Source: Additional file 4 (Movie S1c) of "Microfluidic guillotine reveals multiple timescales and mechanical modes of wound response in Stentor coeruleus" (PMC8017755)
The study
The authors use a microfluidic "guillotine", a channel with a blade, to cut Stentor coeruleus, a large single-celled ciliate covered in cilia, lengthwise into fragments. They measure how long wounds take to close, film how wounded cells behave, and test chemicals that affect cilia or contractile fibres.

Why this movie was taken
It is one of a set recording the behaviour of live cells just after wounding. This cell was cut in Regime 2, the faster flow setting (about 6.3 cm/s at each blade), in which cells are torn and the membrane is ruptured extensively. No chemical treatment is mentioned for this movie. It is a single brightfield view from a high-speed camera on an inverted microscope, with no fluorescent marker. The printed clock runs from 0.00 to 67.00 s; whether zero is the moment of cutting is not stated. Scale bar 200 µm.

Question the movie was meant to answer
What does a severely wounded Stentor fragment do in the first minute or so of filming, and how do its shape, position and surrounding material change, if at all?

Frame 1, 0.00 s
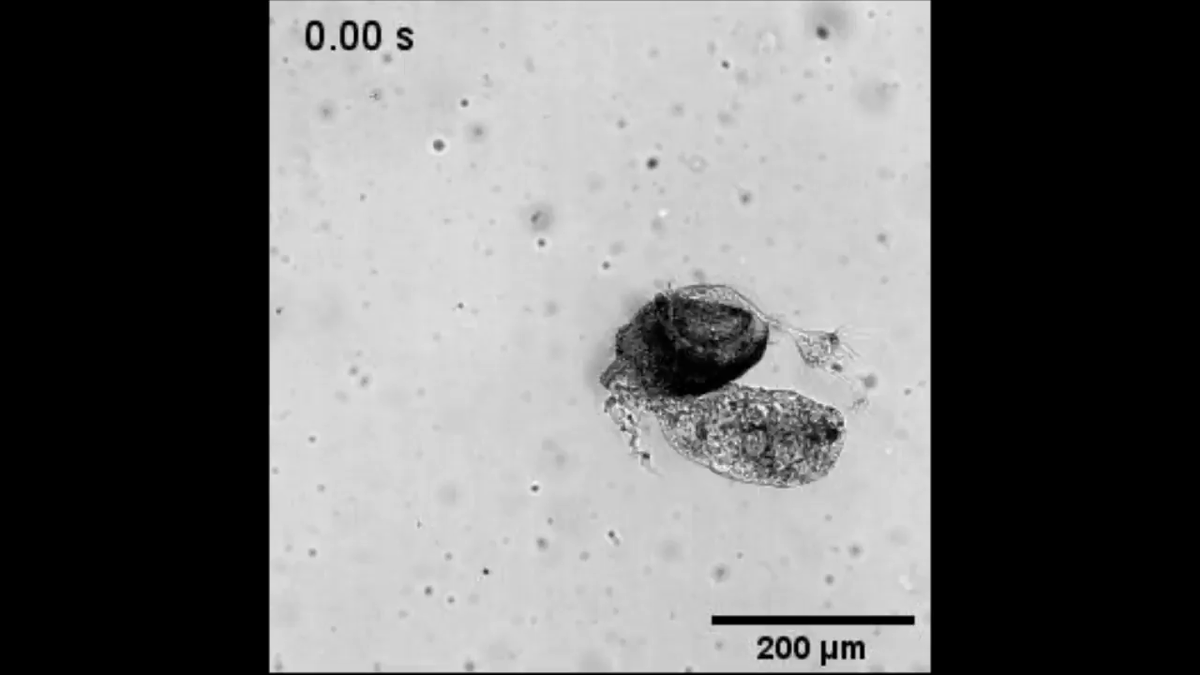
Stentor coeruleus is one giant cell, normally trumpet-shaped. Its pigmented cortex carries rows of cilia above microtubule bundles that help it extend and contractile myonemes that shorten it rapidly, while a band of compound cilia around the oral end drives feeding and swimming. The cortex encloses fluid, vacuolated cytoplasm and a beaded macronucleus, so a large tear risks losing cytoplasm and letting medium in. The experiment asks whether a badly torn fragment can hold itself together, and whether contraction, ciliary motion or loss of material changes its form.

This fragment is already severely disrupted. Its densest part is a compact, nearly opaque body about 150 µm across, probably contracted, folded cortex with packed pigment and cytoplasm; the curved rim on it could be oral band or a cortical fold. Against it lies a paler, granular lobe of similar size, most likely cytoplasm that has bulged through the wound. The lobe's smooth outline suggests that something confines it, but brightfield cannot show whether that is resealed membrane, stretched old membrane or a gelled surface. A thin tether holds a torn tag with hair-like projections, probably cilia, and ragged material trails from the opposite side. One frame cannot show whether cilia are beating or leakage continues.

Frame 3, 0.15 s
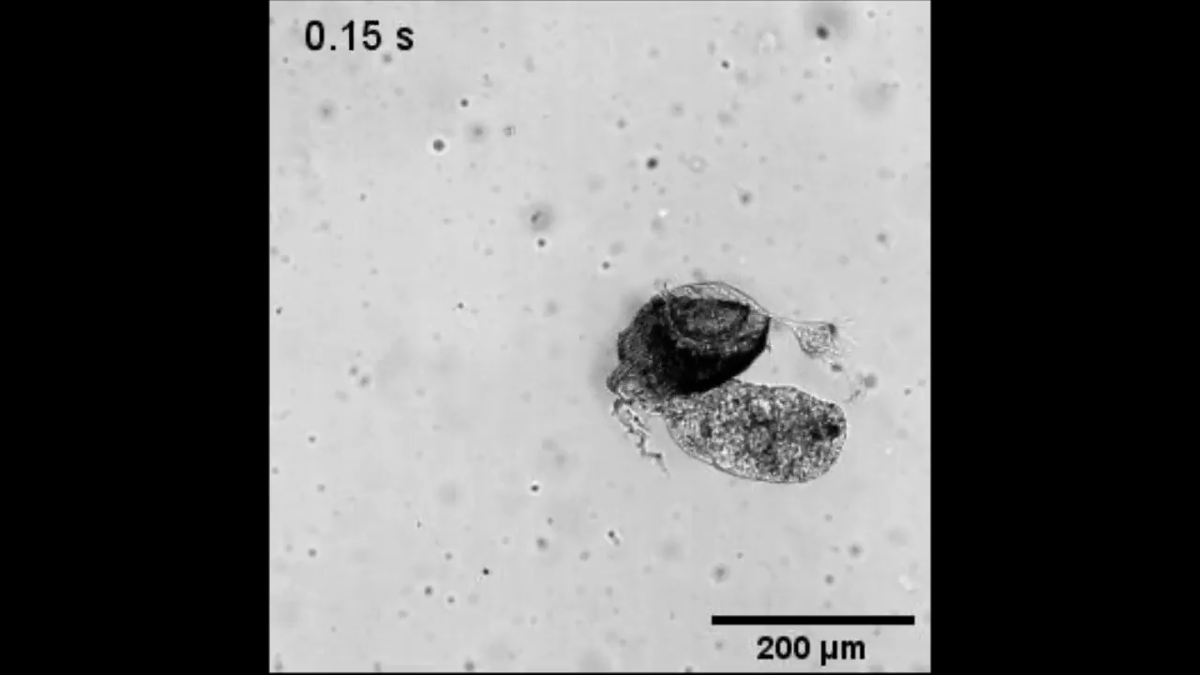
The fragment turns slightly as one connected piece, so its cilia are probably still generating thrust despite the severe tear. In 0.15 s the ragged trailing material shifts roughly 10 µm toward the lobe side, while the lobe's free end moves about 4 µm and the tethered tag about 10 µm the opposite way around the body, a rotation of only a few degrees. Most surrounding particles stay put, which argues against bulk flow, although some may be stuck to the chamber and slow recoil of stretched tissue could contribute.

The tag's hair-like projections are arranged differently, as expected if they are beating cilia. In intact ciliates, cilia beat tens of times per second, so these two frames cannot resolve a stroke.

The dense body and the granular lobe keep their sizes and smooth outlines. No new shortening is visible, though myonemes can contract within milliseconds, and there is no obvious burst of cytoplasm from the lobe. Whatever bounds the lobe withstands this motion, but that does not show the wound is sealed.

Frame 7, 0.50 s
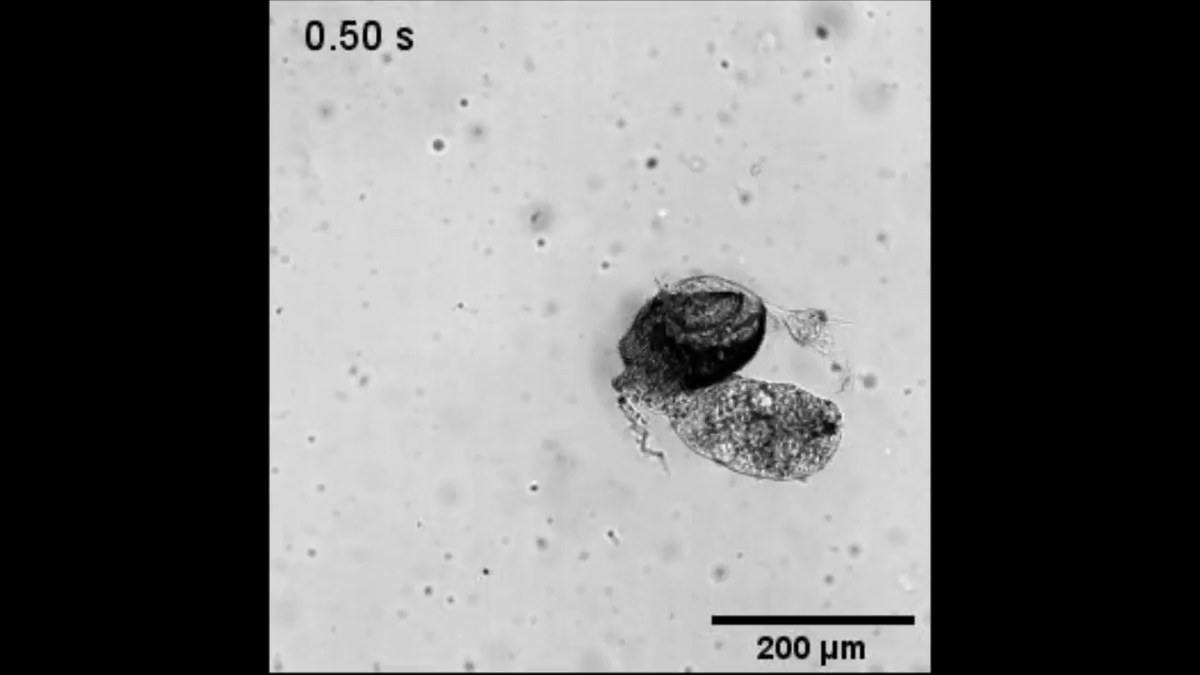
The fragment keeps turning, but the dense body seems to roll out of the viewing plane while the lobe follows less. Over 0.35 s its corner carries the tether and tag about 15 µm away from the lobe, and the folds on its face come into view at a new angle, whereas the lobe's free end shifts only about 5 µm. The junction between them must therefore be somewhat flexible. The slight narrowing of the whole fragment fits tilting better than myoneme shortening, since the body shows no abrupt contraction.

The tag's projections differ in every frame, supporting live cilia whose basal bodies and ATP supply still work on torn cortex, although twisting could also rearrange them.

The earlier argument against flow now looks weaker: a small body appears to cross the field at roughly 0.7 mm/s while others stay fixed. It could be a swimming microbe or debris in a moving layer. The lobe remains smoothly bounded, with no visible outpouring of cytoplasm.

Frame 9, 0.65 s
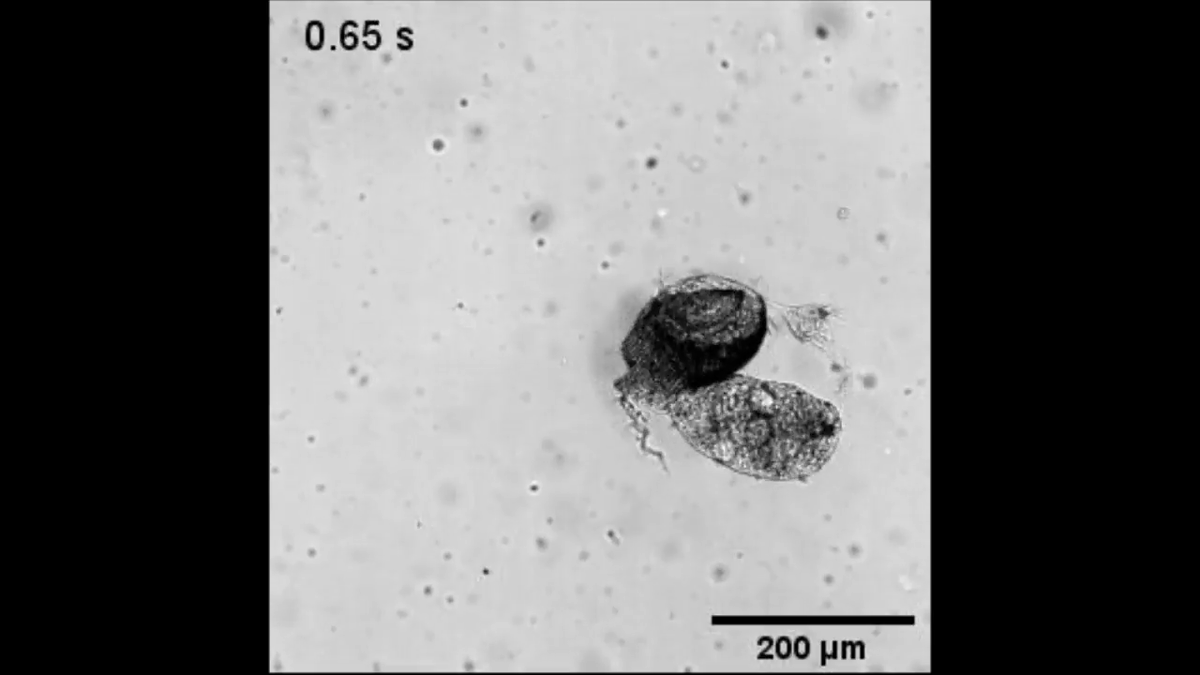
The fragment's turning has slowed, although its cilia are probably still active. The dense body and lobe shift only about 2-4 µm in 0.15 s, compared with roughly 10 µm over the first 0.15 s. The folds on the body's face still change a little, so some rolling out of the viewing plane probably continues. Fine projections now stand out at several places along the body's rim, the tuft at one corner points a new way, and those on the tag have rearranged. This suggests that cilia on the main cortex, not only the torn tag, are moving. Uneven or opposing thrust around a distorted body could produce little net motion, but drag or contact with the chamber could too.

The small body seen crossing earlier appears to have moved another 95 µm or so past stationary neighbours, which favours a swimming microbe over bulk flow. The lobe keeps its outline and its pale inclusion stays in place, so there is no sign of rapid leakage or internal streaming.

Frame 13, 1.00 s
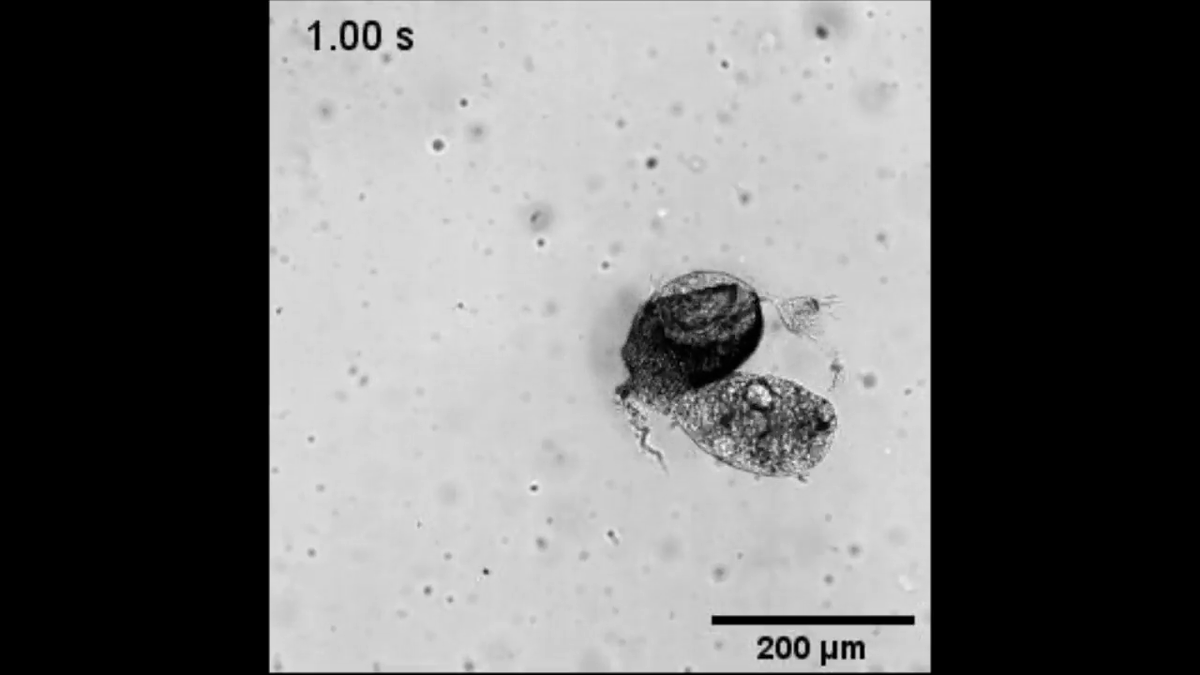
The fragment keeps turning slowly as a connected whole, probably driven by weak or poorly coordinated cilia. Over 0.35 s the lobe and its pale inclusion, possibly a vacuole, shift together by about 5 µm toward the dense body, while the corner bearing the ragged strand moves several micrometres the other way. The folds on the body's face tilt further, so rolling continues at about the slower pace seen last time.

The torn tag moves farther, roughly 10 µm, and its projections fan out differently, so its tether is flexible; live ciliary beating remains likely but unresolved. A wisp beyond the tag also swings, either attached by a strand too faint to see or pushed by local ciliary flow, since free particles farther away stay still.

The lobe remains smoothly bounded and close to its earlier size. Its inclusion moves with it rather than streaming through the cytoplasm, so there is still no sign of rapid leakage or of a myoneme contraction.

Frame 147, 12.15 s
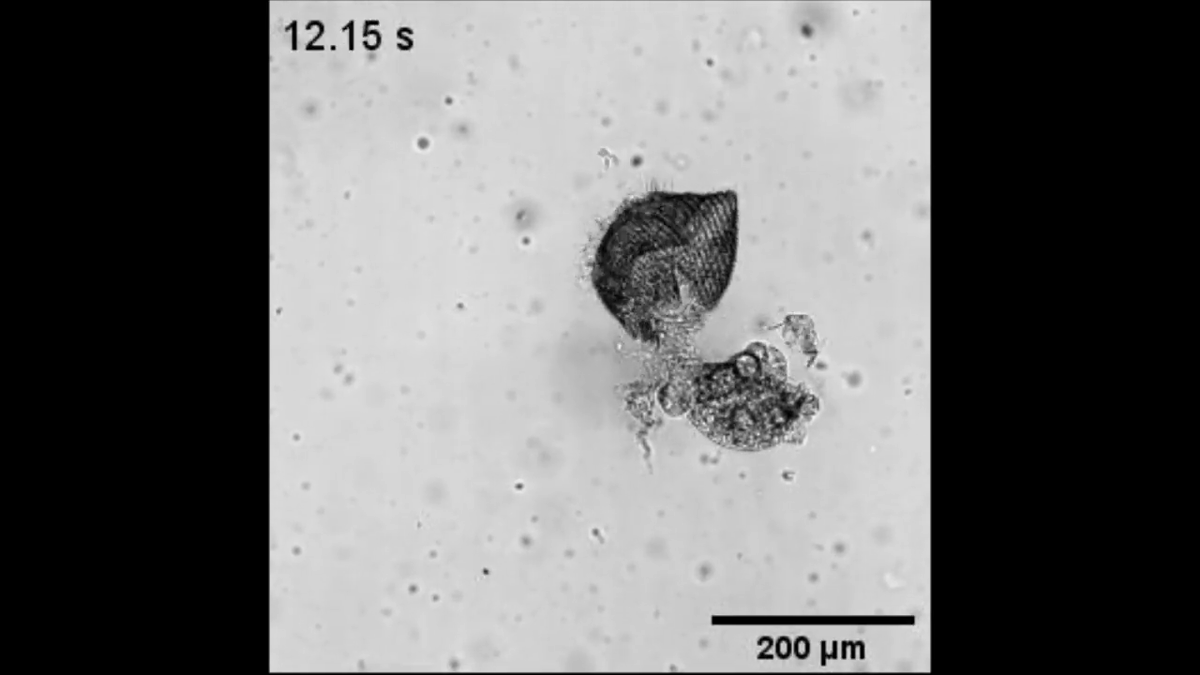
The main body is pulling apart from its spilled cytoplasm. Over these 11 s its centre moves nearly 90 µm, mostly between about 4 and 7 s, while the lobe stays nearly in place, leaving a granular bridge roughly 30-45 µm wide. As it moves, the dense cortex opens out, its outline growing by about a fifth, so re-extension of a folded or contracted cortex probably adds to ciliary pull. Cilia fringing the cortex change arrangement between frames. By the end the body is nearly stationary, so the bridge or balanced thrust may be holding it.

The formerly opaque body now shows parallel pigment stripes and clear ciliary rows, confirming organised cortex.

The lobe loses its smooth outline. A bulge grows from its side facing the tag at about 3 s, touches the torn tag, which rounds up against it, and is left as a bleb when the tag lifts off at about 6.3 s. Other round blebs, about 20-40 µm wide, follow, probably where the boundary is failing or resealing around small volumes, though some could be displaced vacuoles. A hazy, out-of-focus patch beside the bridge is probably material lost from the wound.

The freed tag turns in place, suggesting that detached cortex keeps its cilia beating.

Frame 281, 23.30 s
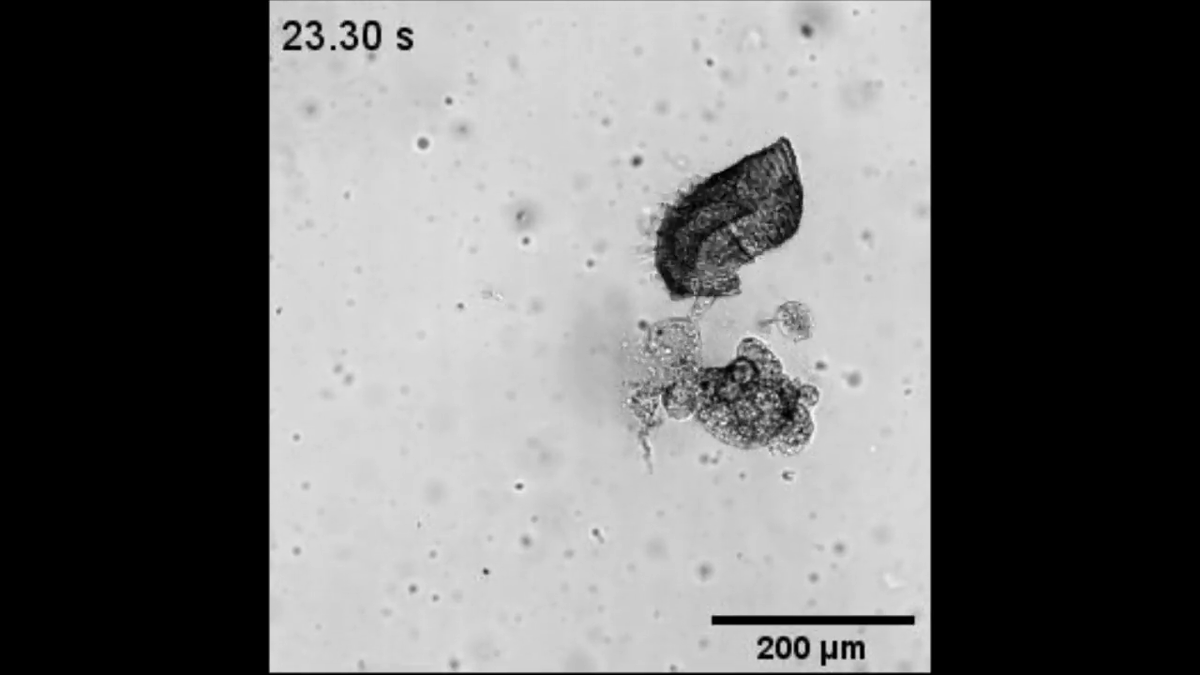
The main cortical body has folded, tipped over and begun to spin, and a thin neck is now all that visibly holds it to its spilled cytoplasm. From about 16 to 19 s its open side swings down against the bridge and the body narrows from about 130 to 95 µm, probably as cortex folds inward or volume is lost. It then rolls over and from about 20 s turns steadily about its long axis. The first turns take about 1.7 s and those around this frame about 1.25 s. Projecting cilia line its edges, so ciliary thrust is the likely motor.

The bridge is still wide at 17 s, yet by 21 s it is a strand about 10 µm across. Its thinning therefore coincides with the tipping and first turns, which fits twisting and pulling, although draining or retraction could also contribute. Separation is not yet visible. The body's net shift of about 75 µm is mostly sideways, so it has swung around its attachment more than escaped.

Much of the bridge remains behind as a pale granular sac, rounded toward the body but ragged on its far side. Blebs on the nearly stationary lobe have enlarged, suggesting a weakening surface or water entry. The detached tag looks rounder and keeps turning.

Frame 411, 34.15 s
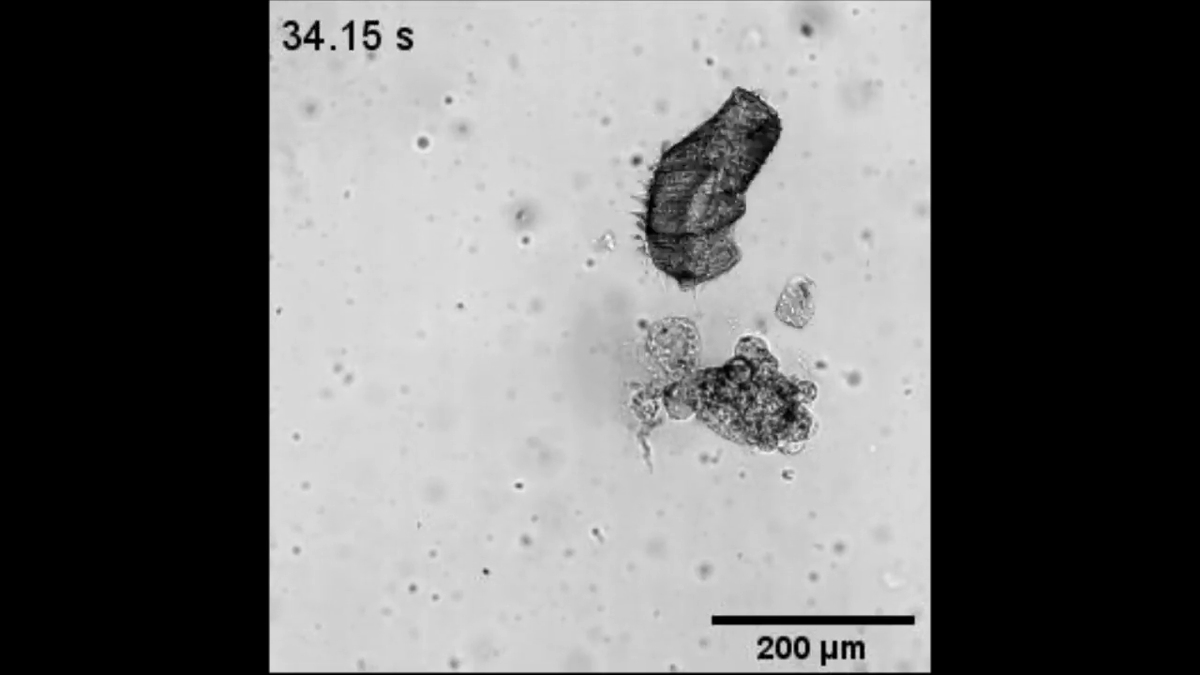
The main cortical body has almost twisted and pulled free of its spilled cytoplasm, but a very fine thread probably still links them. The roughly 10 µm neck stretched and thinned while the body spun: a clear strand still spans the gap at about 31 s, and now only a hair-thin line reaches from the body's near end toward the top of the sac, across about 20-30 µm. Ciliary turning and pulling are the likely forces. The body now turns in about 1.1 s, slightly faster than before, yet has moved only about 10-20 µm farther out, as a tethered cell would.

The body keeps its ciliary rows and deep lengthwise fold and is slightly longer, about 210 µm against 195 µm, so the pulling or relaxation may be extending it. Pale, thin-walled material protrudes from its far end, so the wound may not be fully closed; the fold could be cortex curling around the wound.

The sac left behind has rounded to about 50 µm, with a more complete outline, as expected if membrane reseals or the cytoplasm's surface gels. Blebs persist on the lobe without clear further growth. The detached tag still changes face within fractions of a second, so its cilia probably still beat.

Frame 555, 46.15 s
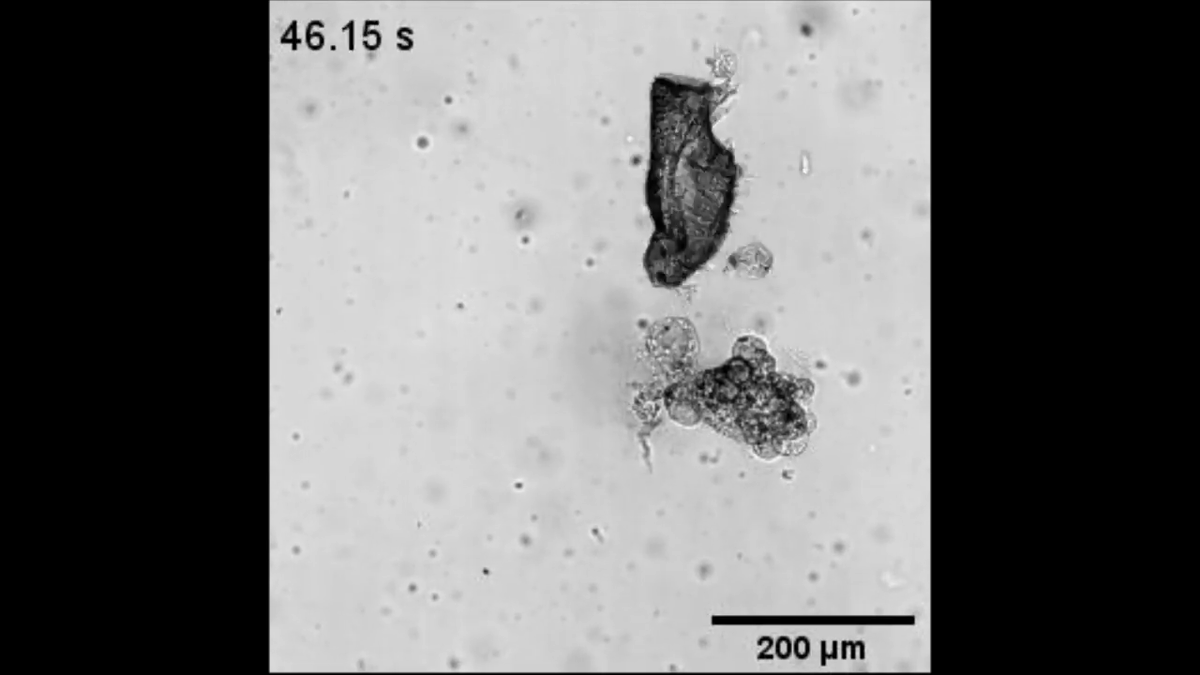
The main cortical body now spins in place, probably still held by the fine thread. It turns about once per second, yet after 12 s its near end remains about 20-40 µm from the sac. A hair-thin line runs across that gap in several views up to about 44 s, and the top of the sac rocks by about 1 µm in time with the spin while the rest of the spill is far steadier. A twisted tether would do this, though currents from the body's cilia could also rock the sac. The bent, folded body may add to the stall by turning thrust into torque.

Each turn exposes a thin, pale flap at the far end and ragged pale material along the concave side, so the wound still looks open. With body length kept, there is no sign of lasting myoneme shortening.

The detached tag, still turning, has drifted about 60 µm toward the body, roughly 40 µm of that in the last second; its own cilia or flow from the body's cilia could carry it. The lobe's formerly smooth lower edge is now bumpier with blebs, suggesting continued surface failure or swelling, whereas the sac stays round and the same size.

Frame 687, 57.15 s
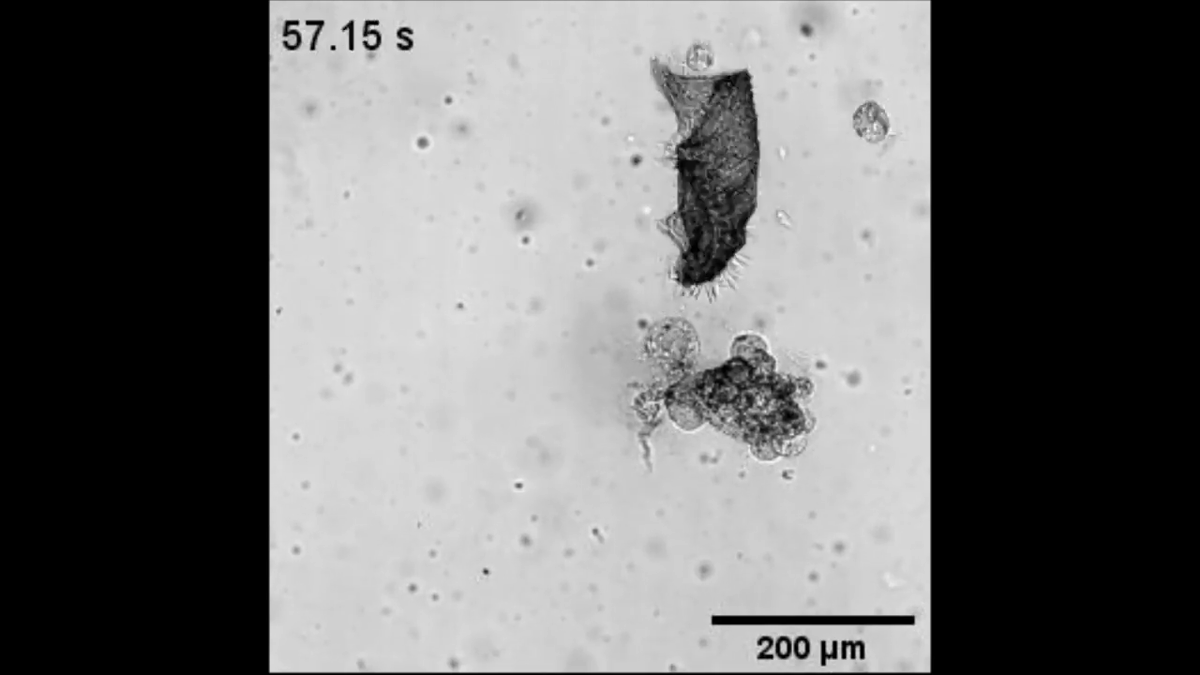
The main cortical body still spins beside its lost cytoplasm, with its wound probably still open. Turns now take about 0.85 s, slightly faster than before, while the near end stays about 20-45 µm from the sac. The fine thread is harder to tell from beating cilia, but the fixed distance suggests that something still holds the body. It looks slightly longer, about 225 µm against 214 µm, with no sign of contraction. Cilia clearly fringe the near end and convex edge, so motility persists, still yielding mostly torque. Each turn swaps the concave side, as expected for a rigid, bent body spinning about its long axis.

A pale sheet still spreads from the far end and ragged folds bulge from the concave side, with no visible narrowing of the gape. A small rounded bleb stays close to that sheet, probably attached.

The detached tag has travelled about 180 µm past the body and is now slowly coming back. Fixed particles elsewhere argue against bulk flow, so its visible cilia probably propel it, perhaps helped by currents from the spinning body.

The sac remains about 50 µm wide, while a few lobe blebs look slightly rounder, consistent with slow swelling.

